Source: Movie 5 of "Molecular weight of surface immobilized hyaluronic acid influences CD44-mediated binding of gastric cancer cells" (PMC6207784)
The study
The authors coat tissue culture polystyrene (TCPS) with poly-L-lysine (PLL) and then hyaluronic acid of 6.4, 752 or 1500 kDa. They compare how two human gastric cancer cell lines, AGS and MKN45, behave on these surfaces. Hyaluronic acid is a sugar polymer of the extracellular matrix; its main cell-surface receptor is CD44.

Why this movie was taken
It belongs to the single-cell motility test. It shows AGS cells on plain TCPS, a control with neither PLL nor hyaluronic acid; companion movies show the other surfaces and MKN45. It is a single grey panel that appears to be transmitted light, with no fluorescent marker mentioned. The methods give an inverted microscope, 40X, 37 °C, 5% CO2, and one image per minute for 60 min. The file has more distinct frames than that implies, so the timing of this clip is unsure. No clock or scale bar is visible; time since seeding is not stated.

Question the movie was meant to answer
Do individual AGS cells move on the uncoated control surface over the recording, and if so, how far?

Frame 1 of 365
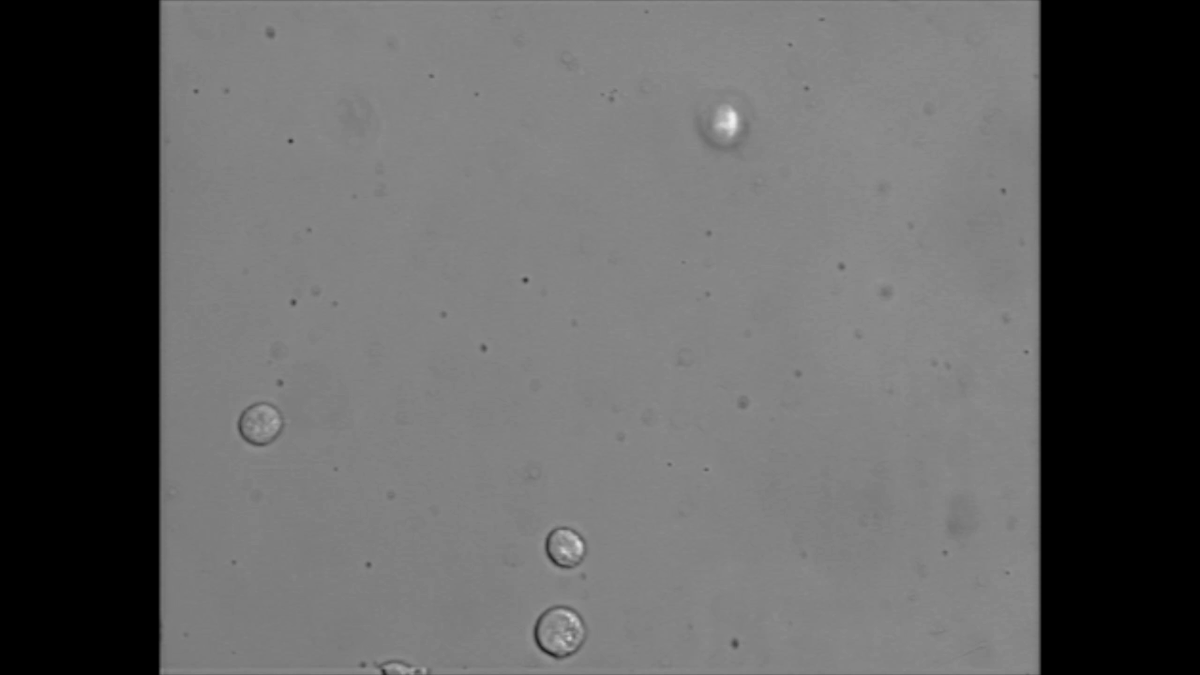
AGS cells are gastric adenocarcinoma epithelial cells, sparse enough here that each must deal with the plastic largely on its own. On bare TCPS there is no hyaluronic acid layer for CD44 to grip, so adhesion would normally depend on integrins binding proteins such as fibronectin and vitronectin, adsorbed from serum or secreted by the cell. In adherent cells generally, bound integrins cluster, actin polymerisation pushes out a lamellipodium, and myosin pulls against the new adhesions; a cell crawls only once that traction becomes polarised. This control asks how much movement AGS cells achieve without the coating.

At the start, most cells have not spread. Three are nearly spherical, with smooth rims, granular cytoplasm and no visible lamella or protrusion, so cortical tension still dominates over adhesion; they probably settled recently, although rounding for division or poor health could look the same. A fourth cell, bright and out of focus, probably sits above the plane of the others, either loosely held or floating. Only the cell cut off by the lower border looks flattened, with a pointed extension, which suggests that this surface can support spreading. None of the round cells shows a front or rear, and a single frame cannot show whether any of them is moving.

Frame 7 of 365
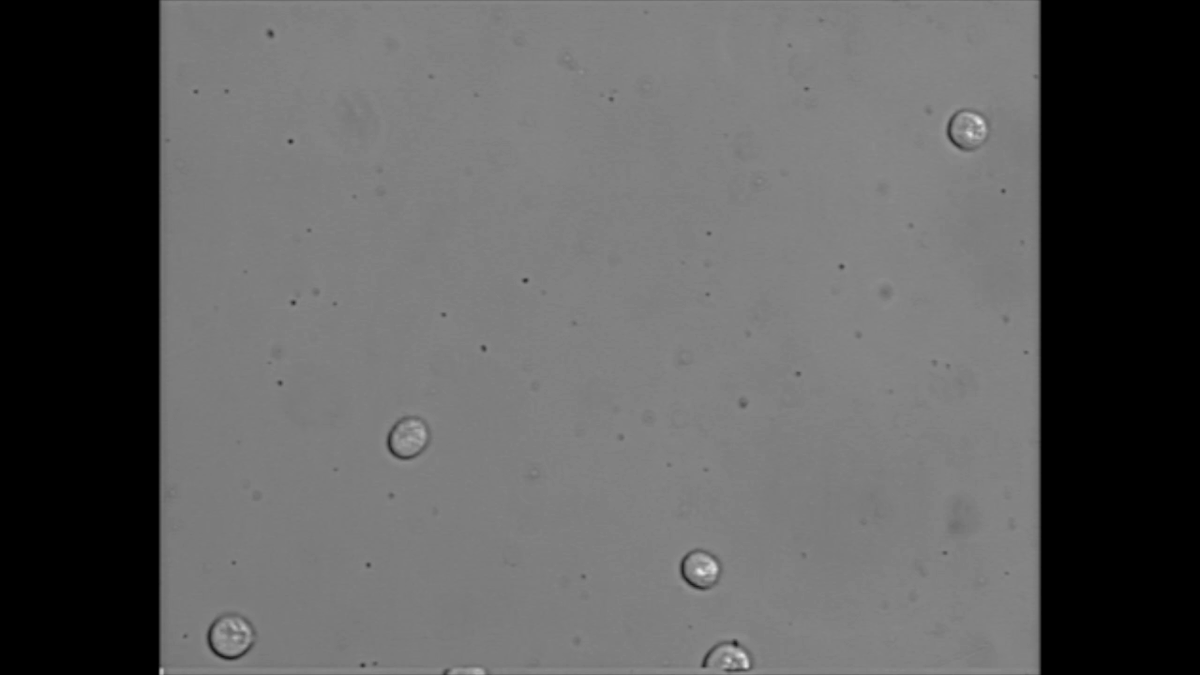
The round AGS cells are most likely being carried by moving medium, not crawling, so they have little or no firm adhesion to the plastic. The view is unchanged until a single step in which the likely matches of all four complete cells shift the same way, by about three to six cell diameters. Holding each image for six frames would fit 61 images at one per minute, making this step about one minute, far too fast for epithelial crawling. Nor do the cells extend a lamella or form a front.

The displacements differ between cells, so a simple stage shift cannot explain them all. The formerly out-of-focus cell travelled farthest and is now sharp; it probably sank from faster flow above the surface. Another round cell has entered at the lower left. The earlier guess that the round cells had settled should not imply attachment: any integrin bonds were too weak to hold them. The edge cell's identity is now uncertain, weakening the evidence for spreading.

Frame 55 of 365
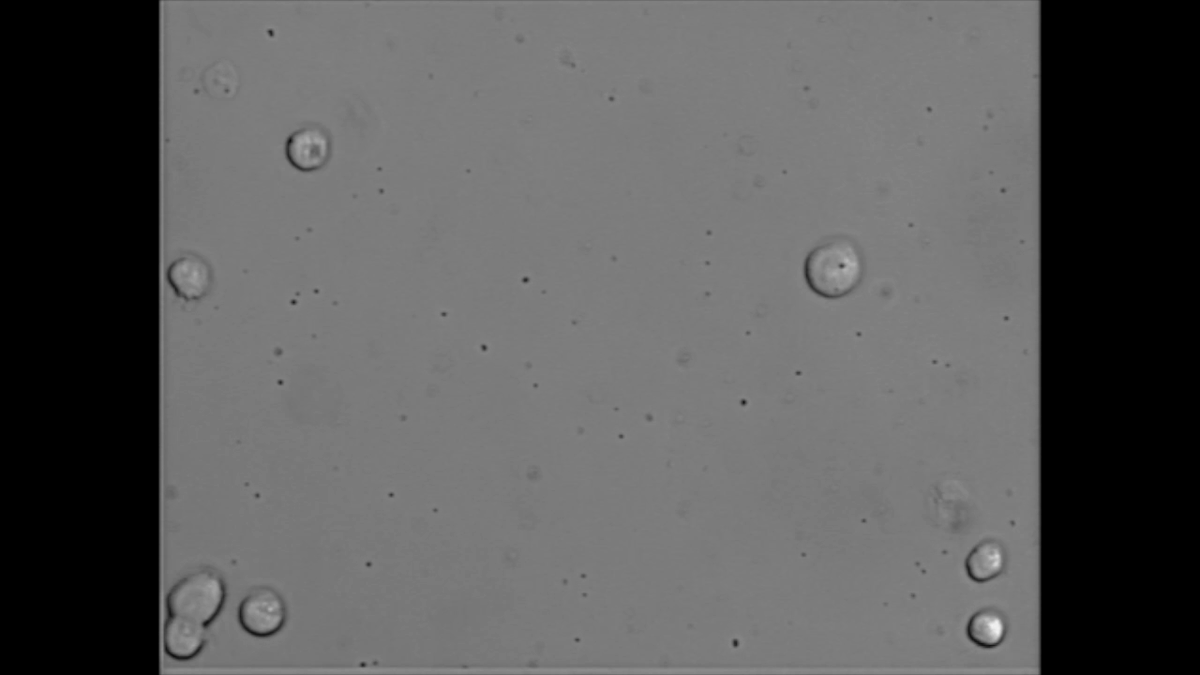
Flow continues to carry most of these AGS cells, but some now resist it, so weak, uneven attachment is beginning to show. The unattached cells travel the same general way in bursts and lulls, including a large cell that enters at the left and crosses most of the field. This shared timing fits moving medium, while specks that stay put argue against a stage shift.

The cell near the lower left barely moves after a short early shift. Another is carried to the right side, then nearly stops; its follower stalls, moves again and arrives beside it. My earlier claim of little or no firm adhesion was therefore too broad. The arrested cells probably hold on by a few integrin bonds or sticky surface proteins, though slower local flow could contribute. They remain round without a lamella, so holding on has not become spreading or crawling.

A faint, flat-looking, angular body, nearly the size of a cell, appears near the upper left within one image step and then stays put. It may be an emptied cell, debris or a thin cell already flattened; one minute is short for a suspended cell to spread, since fibroblast-like Vero cells on glass start a lamella about seven minutes after attaching (PMC6310885).

A joined pair also drifts in at the lower left; whether it is an aggregate or an unfinished division is unclear.

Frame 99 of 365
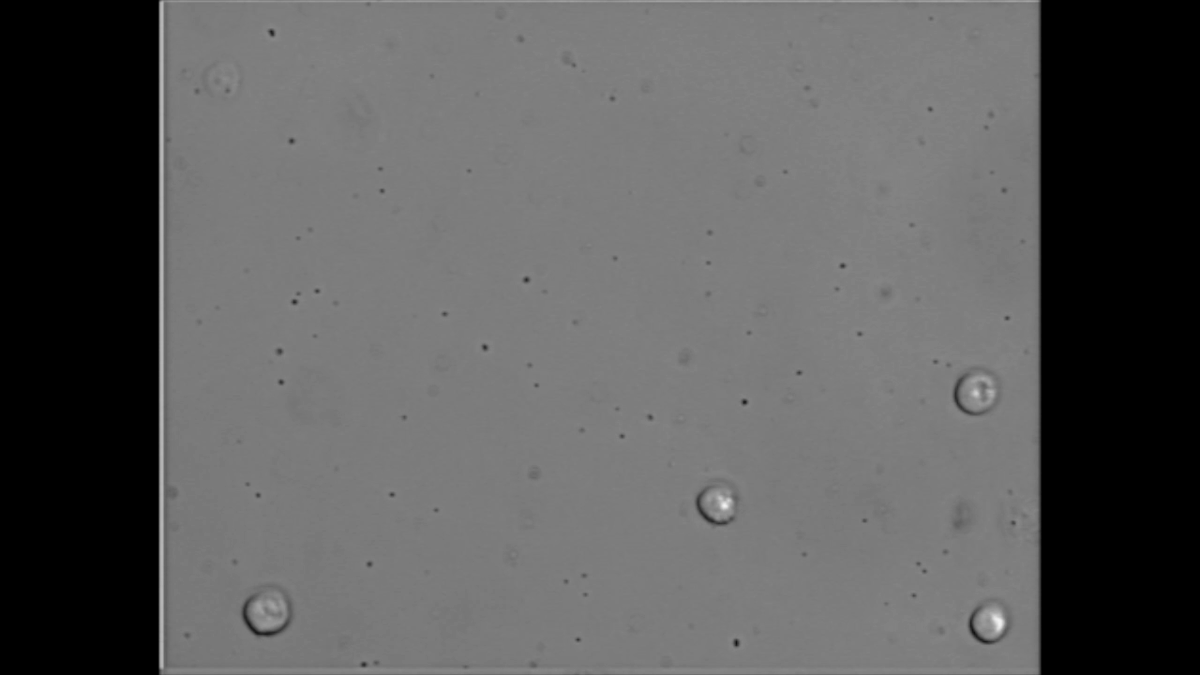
AGS cells are now sorting by how well they hold the plastic. Two unattached cells drift about fourteen to seventeen cell diameters along nearly parallel paths, slowing together toward the end. If each image is held for six frames, this took about seven minutes, far too fast for crawling. Their changing internal pattern, and the shifting small blebs on one of them, suggest rolling.

Of the two cells near the right side, the upper creeps forward, then breaks away and leaves. Its arrest was therefore reversible, probably resting on a few weak bonds that drag could break. The lower one only rocks in place, as if tethered, and the lower-left cell moves by a small fraction of its diameter even as the joined pair brushes past it. Both stay round, so adhesion still has not led to spreading.

The specks and the faint flat body also keep their places while the cells drift. That body arrived during the recording, so it lies in the dish and not in the optics; a stage shift therefore cannot produce this motion.

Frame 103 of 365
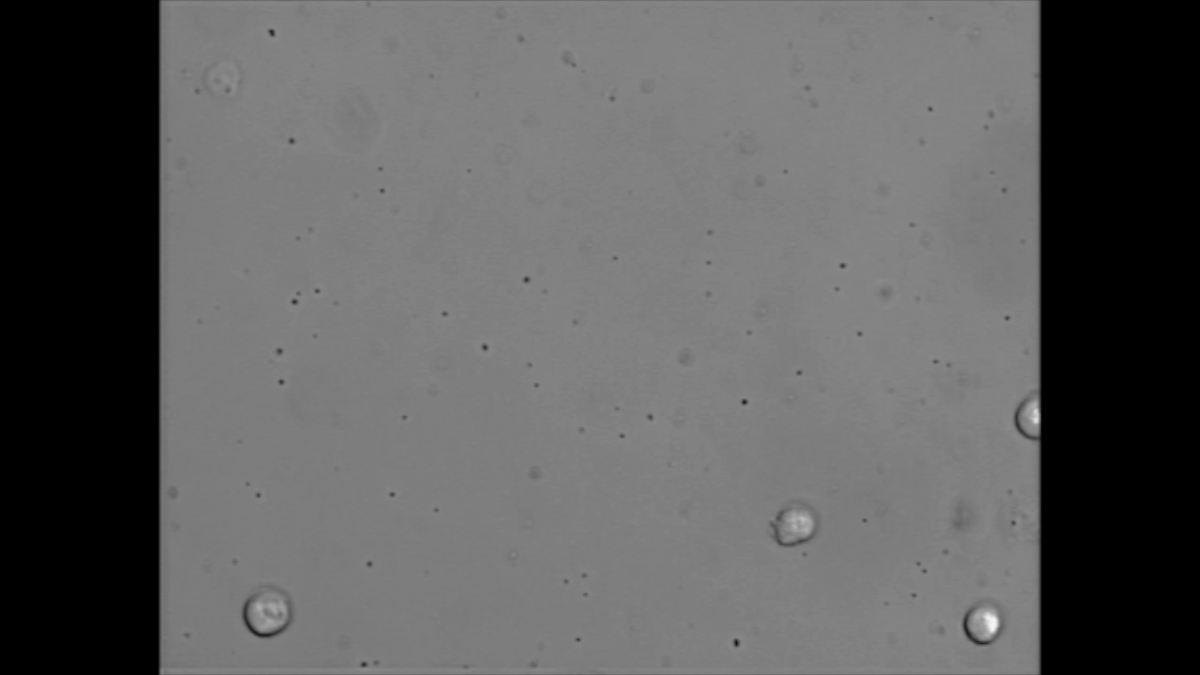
Flow is still carrying the two unattached AGS cells, so their earlier slowing was a lull and not the start of firm attachment. Both move the same way again: the central one by nearly two cell diameters, the other by at least one, until the field edge cuts it off. If each image is held for six frames, this is about one minute, still far too fast for crawling.

The central cell now shows small blebs and an uneven outline on its trailing side, where its rim looked smooth before. Rolling may have brought existing blebs into view, or new ones may have formed where myosin-driven pressure pushed membrane off the cortex; stress is also possible. They are not a lamella, and they do not face the direction of travel.

The lower-right cell shifts slightly against the drift, a fraction of its diameter, which fits rocking on a loose tether better than being swept along. The lower-left cell holds still. Both remain round, so they resist flow without spreading.

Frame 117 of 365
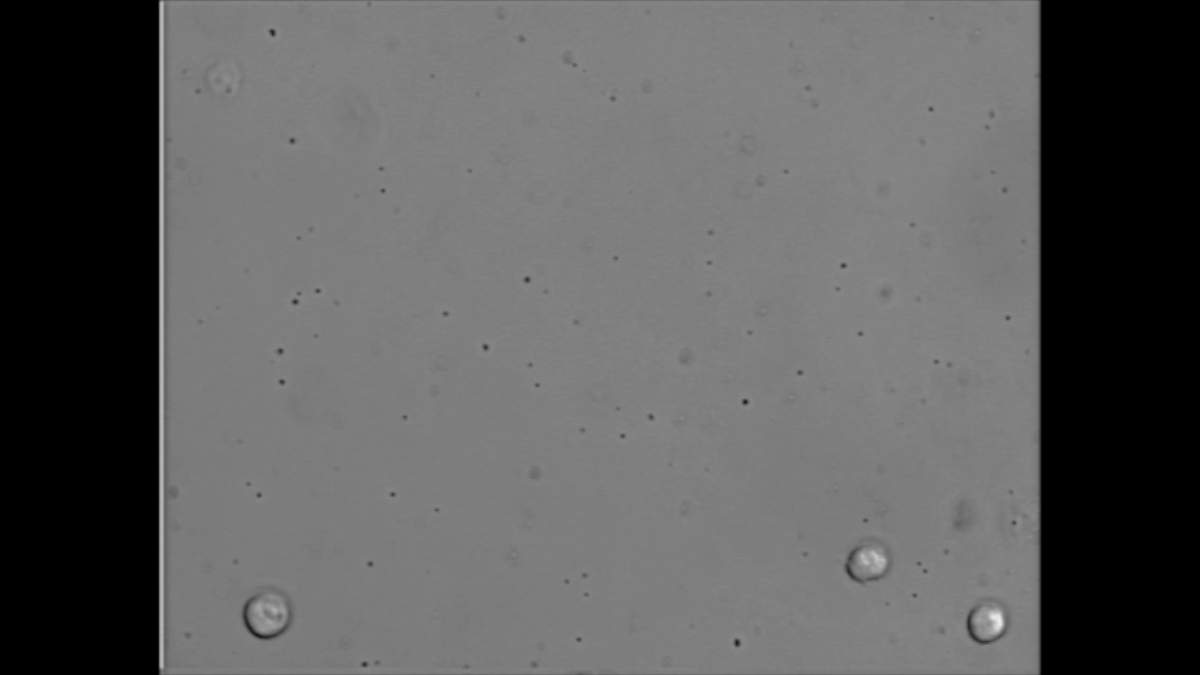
Flow still carries the last drifting AGS cell, but by fits and starts. It first moves only about a tenth of its diameter while the cell at the right edge leaves the field, then travels nearly two diameters toward the lower-right cell. If each image is held for six frames, each step spans about a minute, and the second is still far too fast for crawling. The pause could be a brief, weak contact with the plastic or a local lull in flow.

During that pause, the cell's trailing-side blebs largely disappear and its outline becomes rounder. Simple rolling over so short a distance would barely turn the cell, so the blebs probably retracted, though spinning in place is possible. In other cells, blebs retract within a minute or two as actin and myosin rebuild the cortex beneath the membrane.

The lower-left cell holds still and the lower-right cell shifts only slightly. Neither extends a lamella, so their resistance to flow still has not become spreading or migration.

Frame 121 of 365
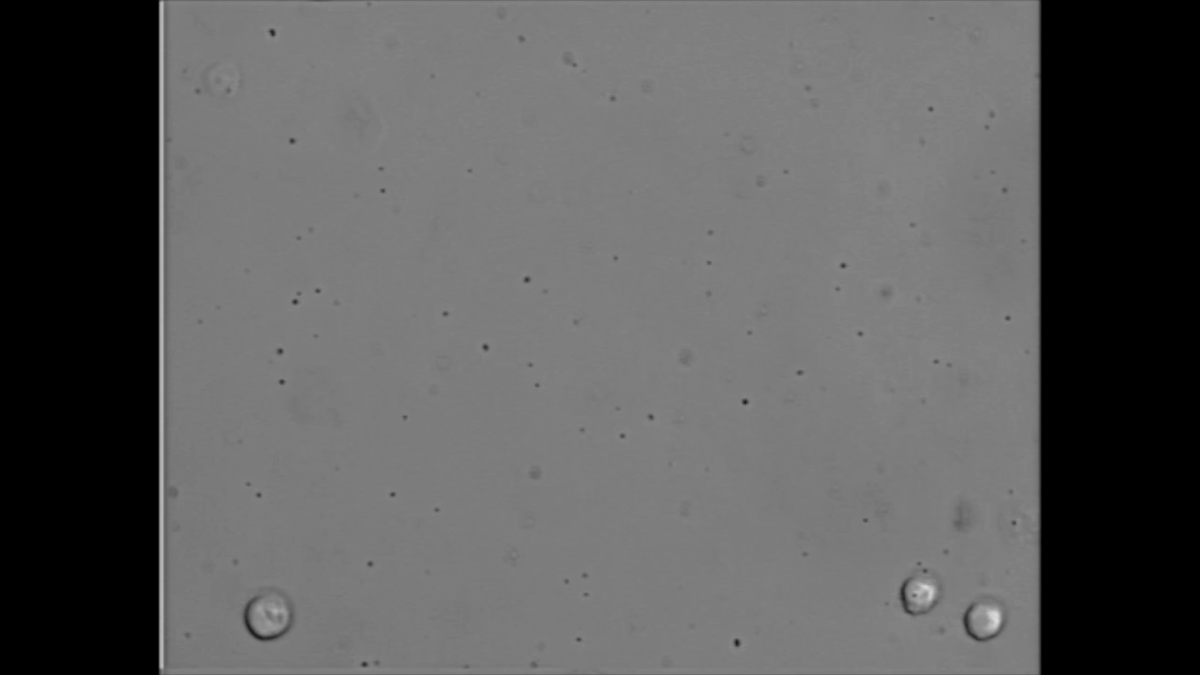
Flow carries the drifting AGS cell another one and a half diameters or so toward the lower-right cell, so its contacts with the plastic are still too weak to stop it. If each image is held for six frames, this is again a single step of about a minute. The cell stops short of its neighbour, leaving a gap of somewhat under one diameter, so nothing yet shows cell-cell adhesion.

The drifting cell's outline is slightly narrower and more uneven, and its internal pattern has changed. Rolling probably presents a different side of it, though renewed cortical contraction or blebbing could also contribute. The dark dot within it matches a speck already at that place, so it is not an organelle.

The lower-right cell shifts a little under a tenth of its diameter against the drift, again more like a loosely tethered cell than one being carried. The lower-left cell barely moves. Neither shows a lamella, so the only large displacement remains passive.

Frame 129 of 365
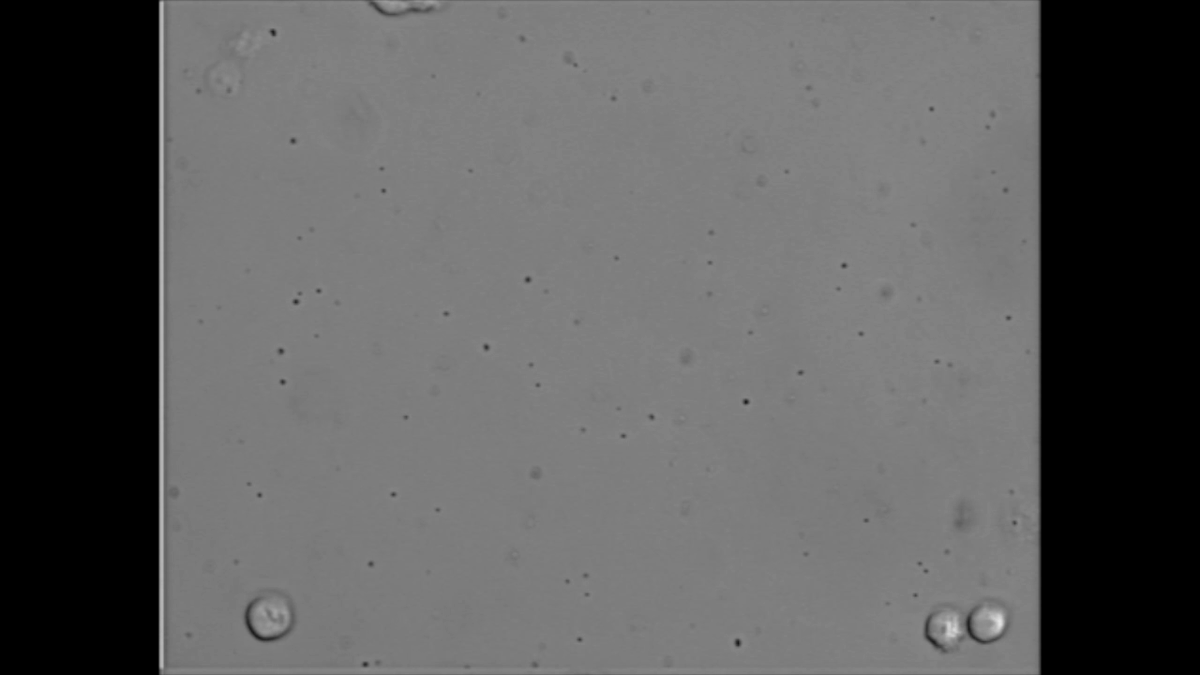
Flow has now brought the drifting AGS cell against its lower-right neighbour, or almost against it, so their meeting comes from transport and not from cells crawling together. The drifting cell covers about one diameter in a single step, probably about a minute. The dark dot once seen inside it stays behind, confirming that it was a speck.

The neighbour shifts about a tenth of its diameter, this time with the drift. A nudge from the arriving cell, or stronger flow pulling on a loose tether, could explain that. Touching does not show adhesion: AGS cells have little or no E-cadherin and no calcium-dependent aggregation was found in them (PMC2362351), so any bond would probably need other surface molecules. Whether the two stay together under further flow would be a better test.

The arriving cell has a small bulge on its lower side, probably a bleb, but no lamella. At the same step an irregular mass, possibly a cell cluster, enters at the upper border. The lower-left cell stays round and almost still.

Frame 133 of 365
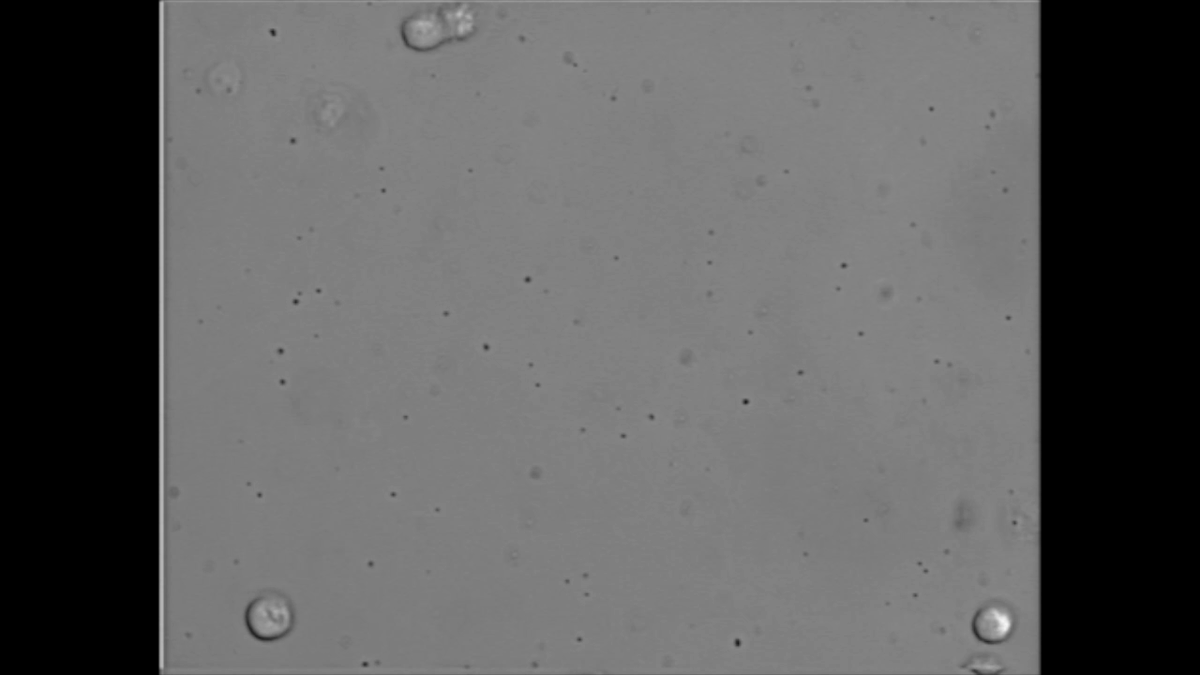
The meeting of the two AGS cells does not hold: flow most likely carries the drifting one around its neighbour and out at the lower border within one step. Any bond between them was therefore too weak to resist drag, or never formed. The neighbour stays close to its old position, moving only about a tenth of its diameter, so its tether to the plastic outlasts the contact. A swap of places is possible, but this path matches the drift elsewhere.

The mass at the upper border moves the same way by about a cell diameter and is now recognisable as a smooth round cell joined to a lumpy, many-lobed partner. That partner may be blebbing heavily or dying, or may be debris. A faint, out-of-focus object travels about twice as far, as expected if it floats higher in faster flow.

The cell cut by the lower border looks flat and pointed although it was round, so the similar edge cell in frame 1 is not evidence of spreading. The lower-left cell stays round and still.

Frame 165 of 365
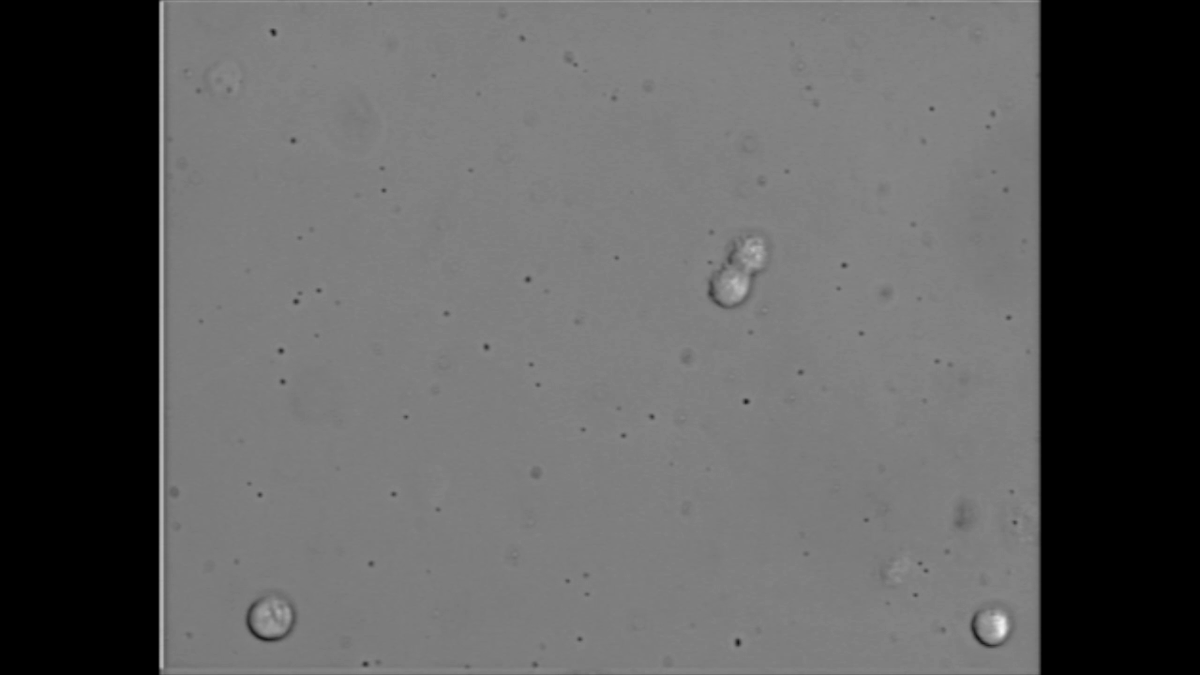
Flow carries the joined AGS pair about nine to ten cell diameters across the field, but the two partners stay attached, so their bond survives forces that their contacts with the plastic do not. They advance nearly two diameters per step, probably each minute, without a pause that would suggest a catch on the surface. They also turn together until they lie roughly broadside to the drift, as a rolling doublet might.

The lumpy partner now looks like a granular cell of similar size with a more compact outline, making debris less likely. Its blebs may have retracted, or rotation may show another side. Whether adhesion molecules or an unfinished division joins them remains unclear; their different textures do not settle it.

The faint object travels parallel but almost twice as fast, supporting faster flow higher above the plastic. The cell at the lower border leaves in the first step, while the two round resident cells shift less than a tenth of a diameter and still show no lamella.

